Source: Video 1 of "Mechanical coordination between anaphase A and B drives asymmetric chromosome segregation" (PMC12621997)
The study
The authors film live C. elegans embryos by spinning-disk confocal microscopy at about 23 °C, track spindle poles and chromosomes in 3D during anaphase, and measure pole-to-pole, chromosome-to-chromosome and chromosome-to-pole distances.

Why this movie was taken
It illustrates the tracking method in an untreated control one-cell embryo (zygote) at its first division. Top panel: 3D projection of mCherry-HIS-58 histone H2B (magenta, chromosomes), GFP::TBG-1 γ-tubulin (green, spindle poles) and GFP::AIR-2 Aurora B (also green, used as a marker of anaphase onset and of the central spindle). Bottom panel: the corresponding Imaris tracking, chromosomes cyan, poles yellow, with track lines coloured by time. A white wireframe box marks the imaged volume; its angle differs between the first and last frames. One stack of 9 planes, 2 µm apart, every 10 s; the printed clock runs from 0 s (anaphase onset) to 150 s. Scale bar 10 µm. Which end is anterior is not stated for this movie.

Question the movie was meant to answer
How do the positions of the chromosomes and the spindle poles change over time after anaphase onset, relative to each other?

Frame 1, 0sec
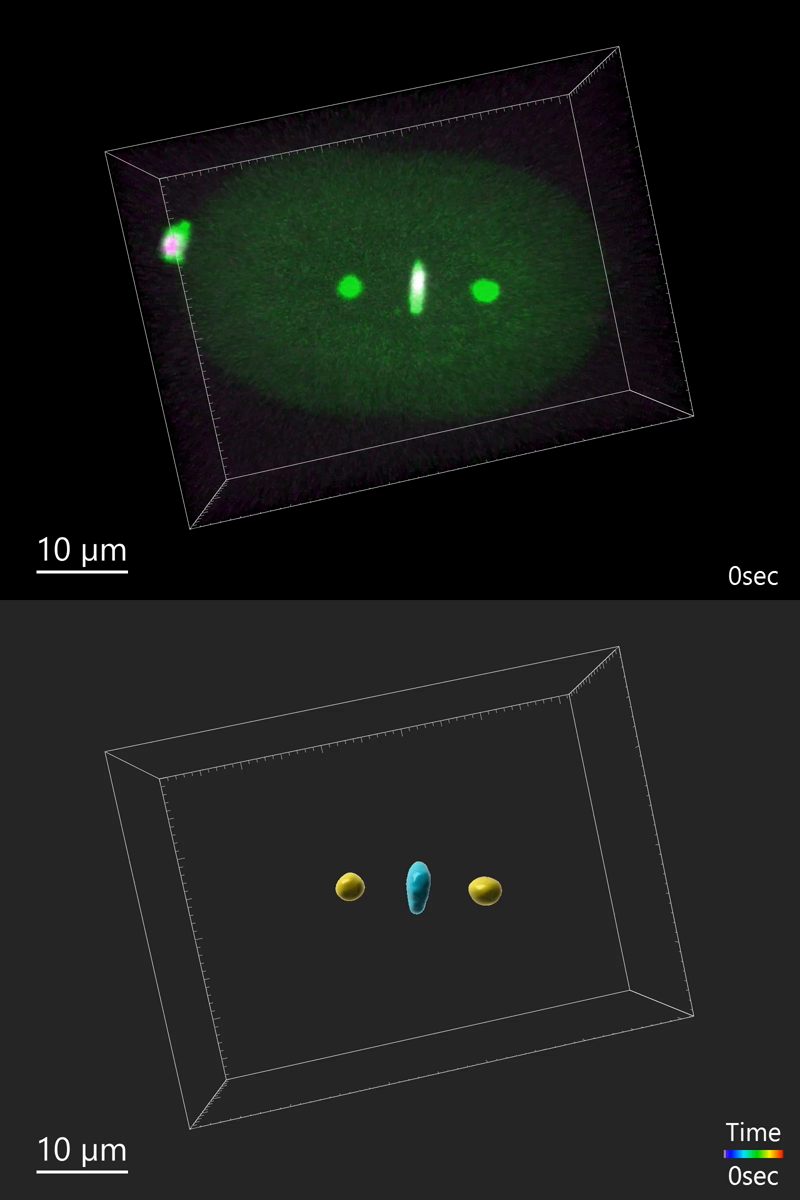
This one-cell *C. elegans* embryo is poised to separate its first set of sister chromatids. Two centrosomes, marked by γ-tubulin, nucleate the spindle microtubules. Some of these attach to the holocentric chromosomes, while astral microtubules reach the cortex, where, from other work, dynein anchored by GPR-1/2 and LIN-5 pulls on them. Aurora B (AIR-2), in the chromosomal passenger complex, sits between sister chromatids until separase cleaves cohesin, then normally moves to the central spindle. Chromatids could separate because the poles move apart (anaphase B), because chromosomes approach their poles (anaphase A), or because midzone microtubules push them outward. Tracking both structures in 3D tests how much each movement contributes.

At anaphase onset, the sisters have not visibly parted: histone and AIR-2 still overlap in a single compact plate, seen edge-on and tracked as one object. The plate lies midway between poles about 15 µm apart, roughly 7 µm from each, as expected for balanced bipolar attachment. The histone- and AIR-2-positive body at one tip of the cell is probably a polar body left from meiosis. Polar bodies usually mark the anterior, and the spindle sits slightly toward the opposite end, so that end is probably posterior.

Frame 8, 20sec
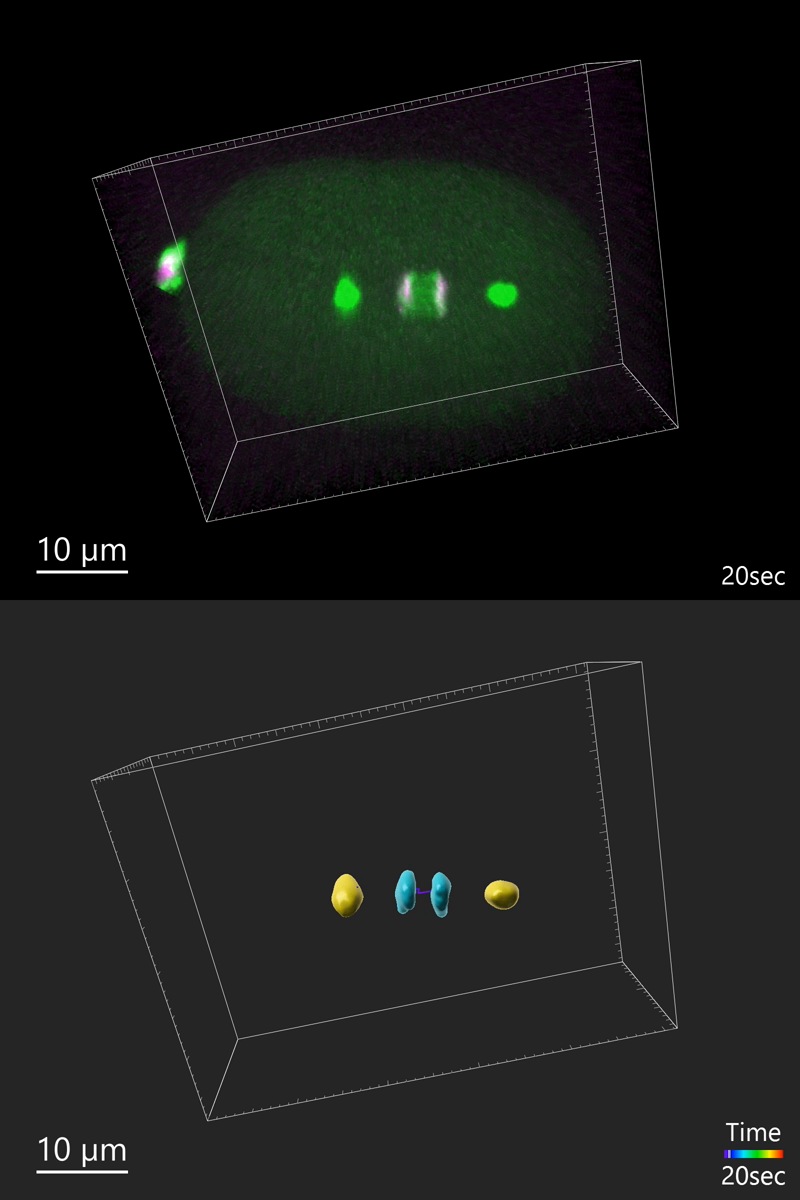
The sister chromatids have come apart and are moving poleward as two parallel sets, as expected once cohesin is cleaved. The sets are about 2 µm apart at 10 s and nearly 4 µm at 20 s, while the poles spread from about 15 to 17 µm. Pole separation therefore accounts for just over half of the chromatid separation. Each set also ends slightly nearer its pole, at about 6.5 µm rather than just over 7 µm. That fits modest anaphase A, though splitting one plate into two centroids shortens this distance by itself, and the rotating view makes my projected distances approximate.

AIR-2 is only beginning to leave the chromatids. At 10 s it covers both sets; at 20 s it is still brightest on them, while a weaker signal now bridges the gap between them. This is probably the start of its transfer to midzone microtubules, which could push the sets outward or restrain the poles. The probable posterior pole moves nearly 2 µm outward while its partner barely moves, consistent with stronger cortical dynein pulling there.

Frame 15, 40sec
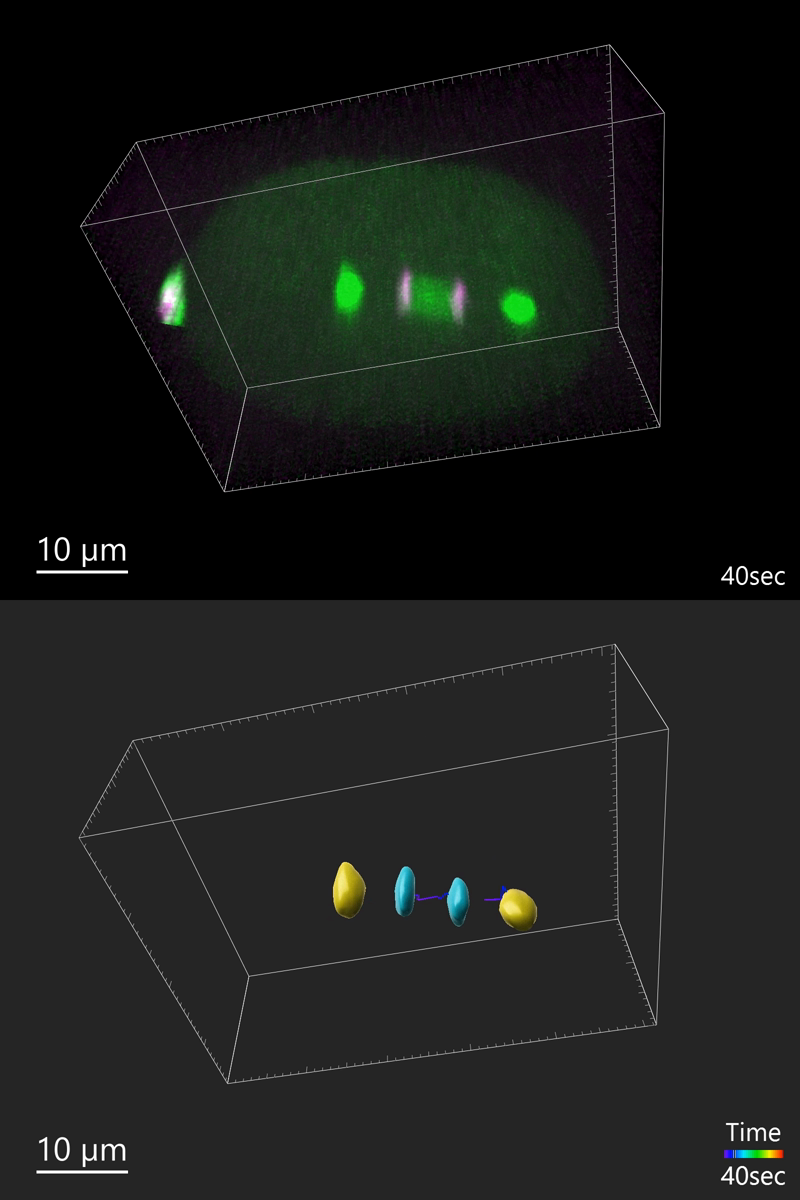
The spindle is now separating the sister chromatids mostly by elongating. Between 20 and 40 s the sets move from nearly 4 to about 6 µm apart while the poles spread from about 17 to 18.5 µm, so pole movement accounts for more than four-fifths of the new gap. Each set closes on its pole by no more than a few tenths of a micrometre, near my measuring error, so any anaphase A is small.

The probable posterior pole and its chromatids do nearly all the moving, while the other half-spindle barely shifts, again consistent with stronger posterior cortical pulling. The spindle also tilts one way and then back, probably the cortex-driven rocking known at this stage. The alternating apparent pole sizes probably reflect depth sampling rather than γ-tubulin change.

AIR-2 has dropped on the chromatids to about the level of the gap and spans the whole distance between the sets without a sharp central band. Its transfer therefore looks incomplete, with part of it probably spread along broadly distributed midzone microtubules. These could push the chromatids outward or link the halves; this control cannot separate that from cortical pulling.

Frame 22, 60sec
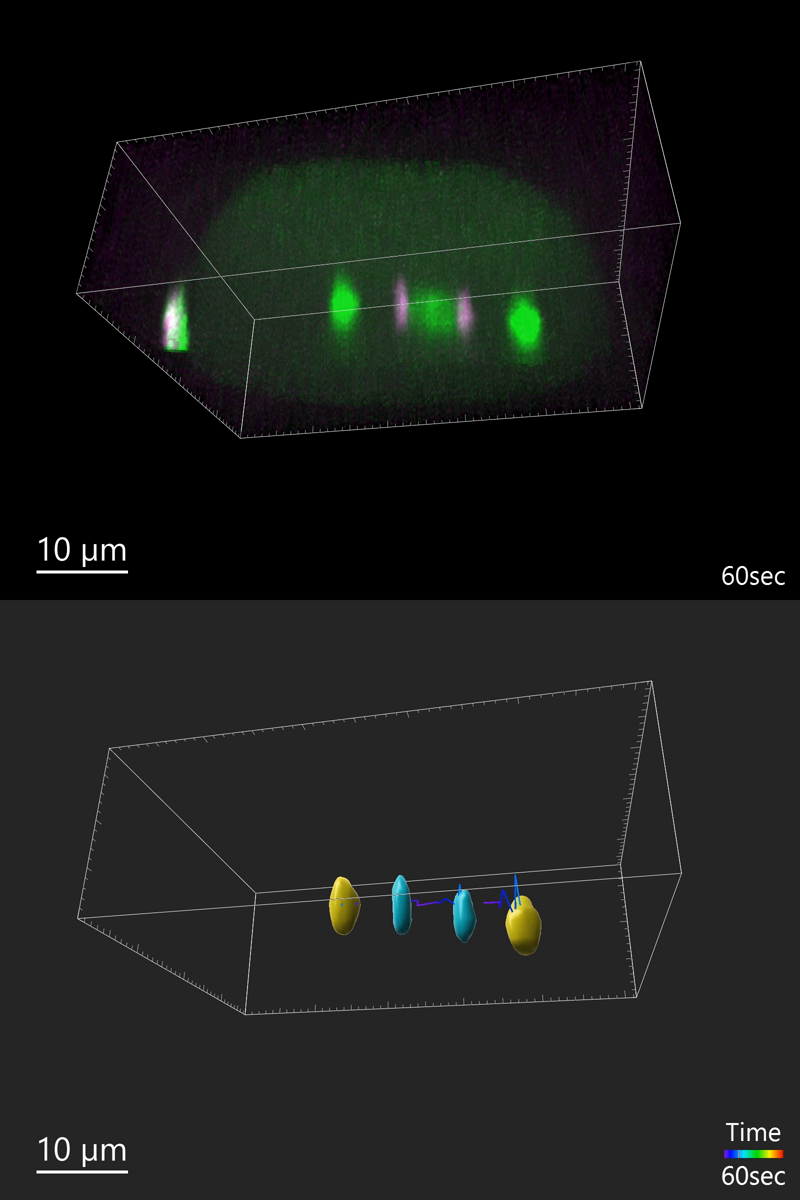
Spindle elongation now accounts for essentially all of the chromatid separation. From 40 to 60 s the poles spread from about 18.5 to 20 µm and the sister sets from about 6 to 7 µm, while each set stays roughly 6.5 µm from its pole. Chromatids and pole therefore travel as a unit in each half-spindle, with no detectable anaphase A. The visible gain all comes after 50 s. At 50 s every pole and chromatid set lies where it did at 40 s, which is unusually still for a rocking spindle and may be the same volume shown again, so I would not read it as a pause.

Both half-spindles now shift outward by similar small amounts, so the earlier posterior bias is not obvious here. The probable posterior pole's track shows transverse excursions, which may be cortex-driven rocking or uncertainty from the 2 µm plane spacing.

AIR-2 is starting to concentrate mid-gap and thin beside the chromatids, probably as midzone microtubules become more organised. Matching pole and chromatid movement fits cortical pulling transmitted through the half-spindles, but midzone pushing could produce it too.

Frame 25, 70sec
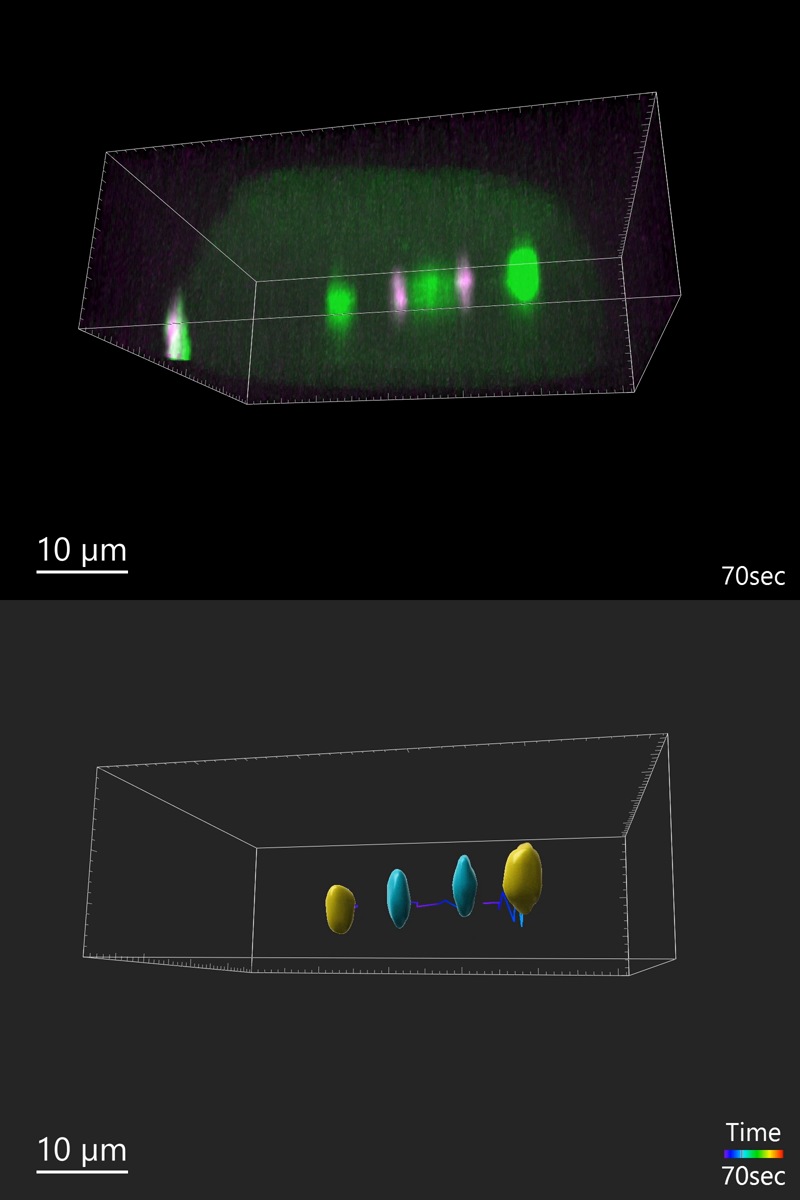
The spindle is now swinging more than it is lengthening. The probable posterior pole crosses from one side of its earlier track to the other, a projected sweep of roughly 5 µm, while the probable anterior pole barely shifts. The posterior chromatids swing with their pole by a smaller amount, so the spindle tilts largely as one body. This coordinated motion favours real rocking over the pole-tracking uncertainty raised earlier, although the changing view affects its apparent size. In other work, such rocking comes from cortical dynein alternately winning on opposite sides, with stronger pulling at the posterior.

Elongation slows: the poles reach only just over 20 µm and the sister sets a little over 7 µm. Each set stays about 6.5 µm from its pole, again showing no detectable anaphase A. AIR-2 remains between the sets and looks slightly more concentrated centrally, probably reflecting continued midzone organisation. A mechanically continuous midzone could help keep the two halves aligned as they rock. I see no clear furrow yet.

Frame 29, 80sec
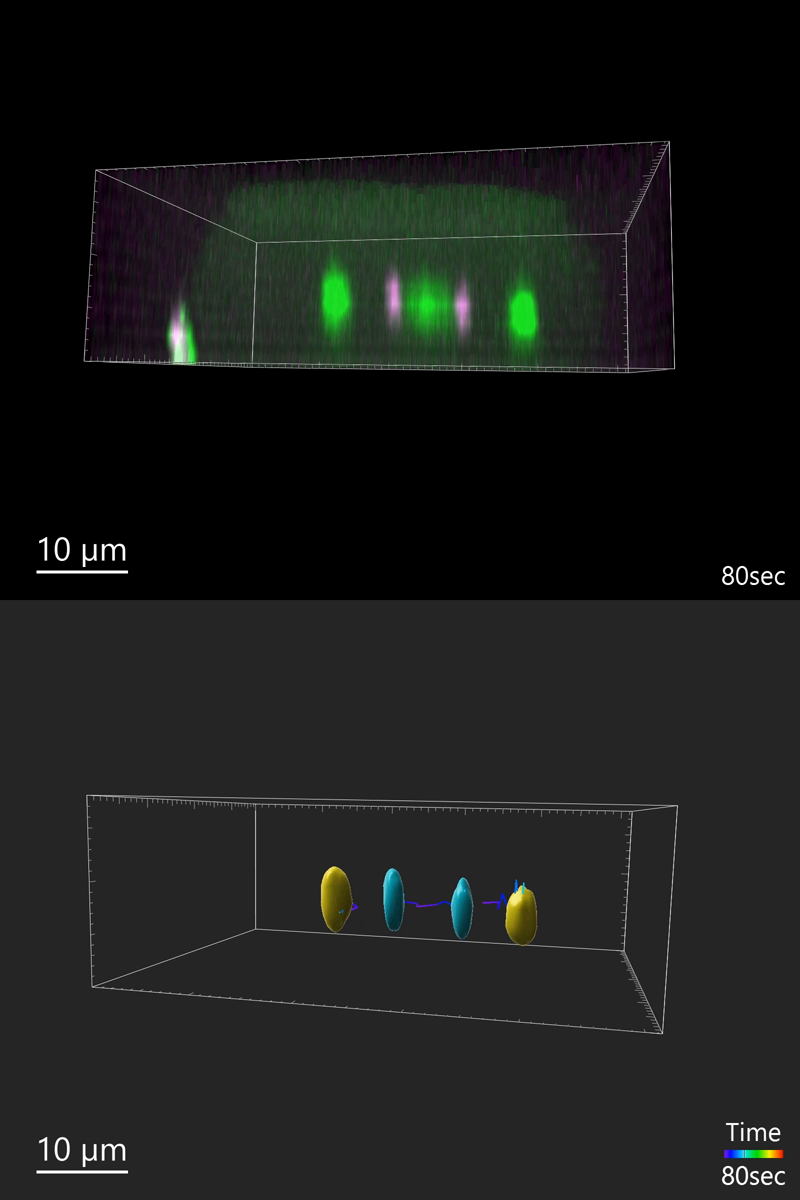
The spindle swings back the other way while lengthening only slightly. The probable posterior pole has returned across its earlier track, and its chromatids follow by a smaller amount; the other pole shifts slightly in the opposite direction, as expected for a rigid body pivoting near its middle. This quick reversal supports rocking by alternating cortical pulls, although the now nearly edge-on view exaggerates depth errors, so I would not size the swing.

The poles are about 20.5 µm apart and the sister sets about 7.5 µm. Both gain a similar few tenths of a micrometre, near my measuring error. Each set remains about 6.5 µm from its pole, so there is still no detectable anaphase A.

AIR-2 is brightest mid-gap, fading toward both sets, probably as antiparallel overlaps become more compact. The cell outline dips very slightly beside this midzone, possibly the first sign of furrowing but too shallow to call.

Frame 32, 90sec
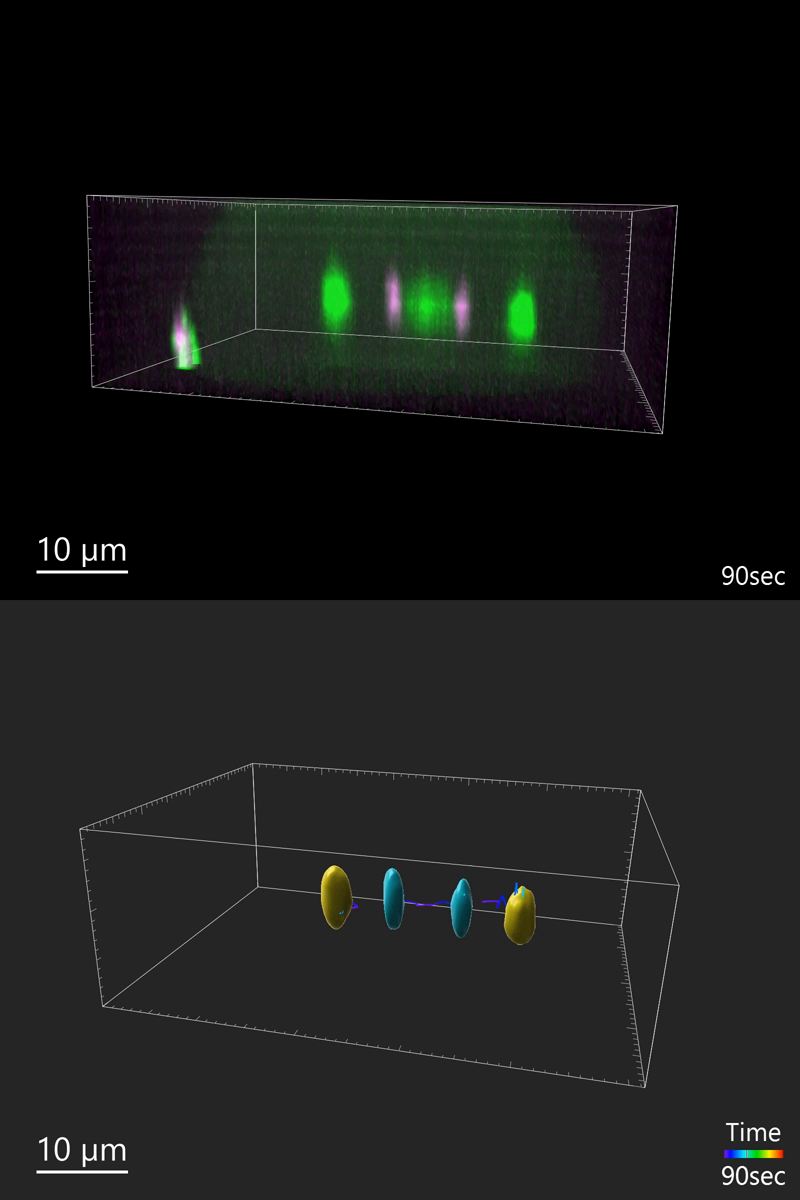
The spindle shows no measurable change over these 10 s. The poles stay about 20.5 µm apart and the sister sets about 7.5 µm, with each set still roughly 6.5 µm from its pole. The sideways positions of both poles and both chromatid sets are also unchanged, although the spindle swung by several micrometres in each of the two previous intervals. Elongation could have met resistance from midzone links and cytoplasmic drag, but that would not explain why rocking stops in every part at once. More probably the viewer is turning the same, or nearly the same, volume, as also seems likely between 40 and 50 s, so I would not call this a stall.

AIR-2 remains brightest mid-gap and tapers toward both sets, so the midzone gives no sign of reorganising. The slight dip in the cell outline cannot be followed from this angle, so furrowing remains unconfirmed.

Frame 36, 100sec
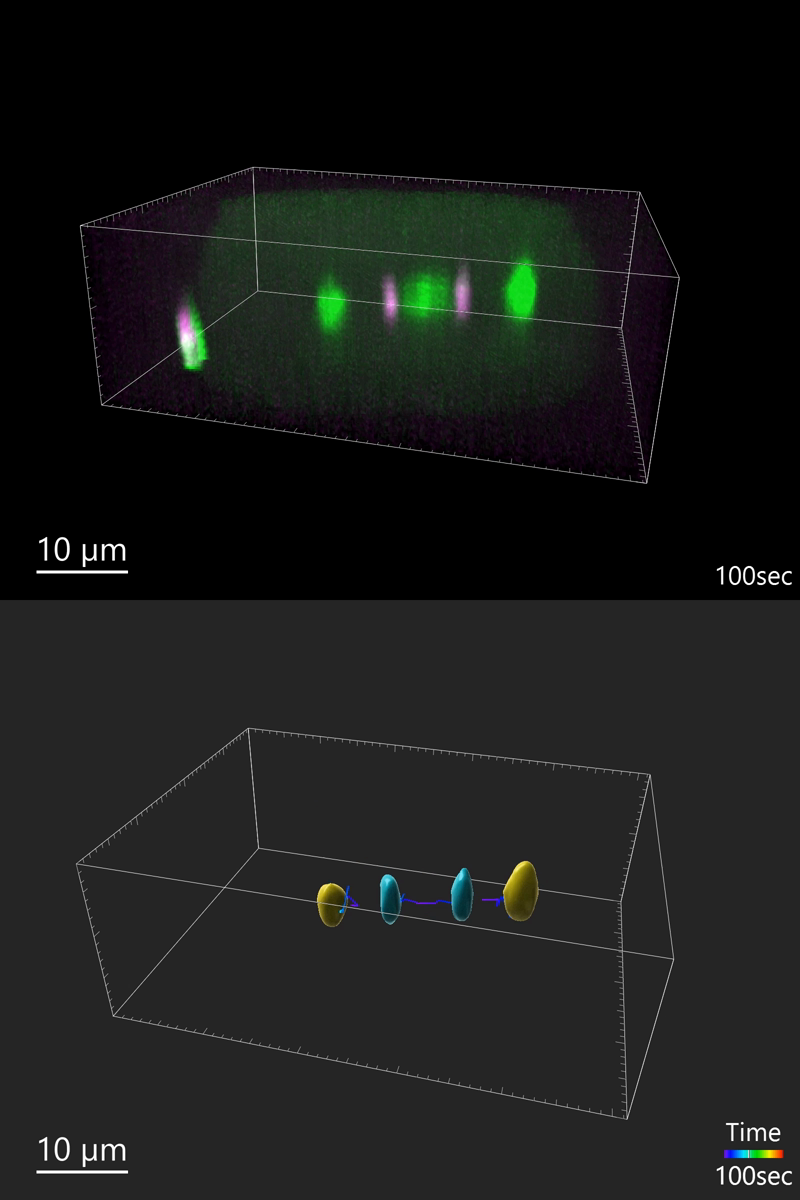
The spindle tilts again and lengthens slightly. The probable posterior pole shifts transversely by nearly 3 µm and its chromatids follow by about half as much. The opposite pole moves about 1 µm the other way, and the chromatids next to it hardly shift. This graded, opposed motion fits a continuous spindle pivoting nearer its anterior half, probably because cortical dynein pulls are still alternating and are stronger at the posterior. Much of the shift is along depth, where planes are 2 µm apart, so its size is uncertain.

The poles reach just over 21 µm apart and the sister sets about 8 µm, each gaining only a few tenths of a micrometre. Nearly all of this comes from the probable anterior pole and its chromatids moving outward, while the posterior half stays at the same distance along the axis. Each set stays about 6.5 µm from its pole, leaving no detectable anaphase A.

AIR-2 forms a somewhat clearer bright band mid-gap with weaker flanks, probably marking a more organised midzone. The cell outline shows no clear furrow.

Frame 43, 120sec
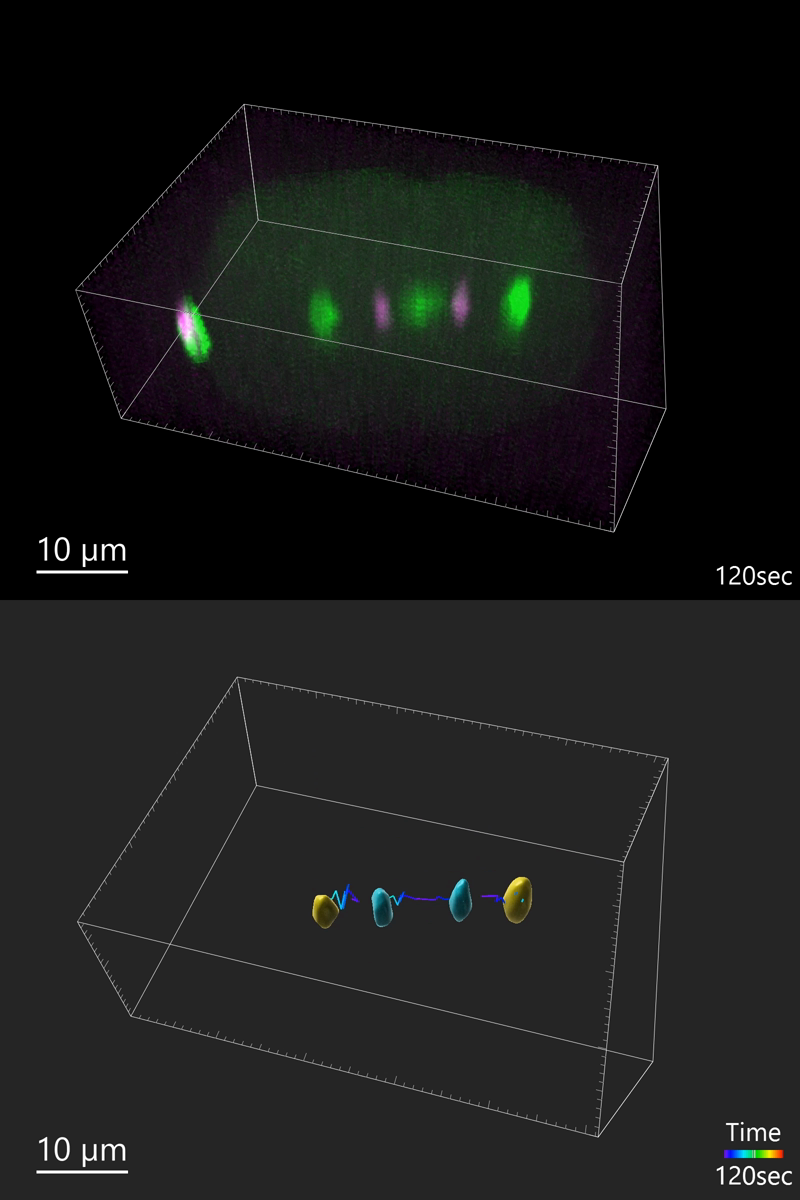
The zygote is probably beginning cytokinesis while its spindle still lengthens slightly. By 120 s its outline has a shallow indentation beside the midzone, clearer than the dip I doubted at 80 s. In other work, centralspindlin and astral cues activate RhoA there, assembling an actomyosin ring; neither is labelled here.

The poles reach nearly 22 µm apart and the sister sets just under 9 µm, with most of the chromatid gain after 110 s. Each set remains about 6.5 µm from its pole, so I detect no anaphase A. The half-spindle on the polar-body side supplies nearly all of this outward movement, while the posterior half, which had moved farther since anaphase onset, holds its place along the axis. The anterior pole also shifts sideways by about a micrometre and carries a zigzag track, so it rocks too, but less than the posterior pole's earlier swings of about 5 µm.

AIR-2 narrows from just over 4 to about 3 µm along the axis and fades on the chromatids, leaving clear spaces between its patch and both sets. This is probably its confinement to the central midzone, around the antiparallel microtubule overlaps.

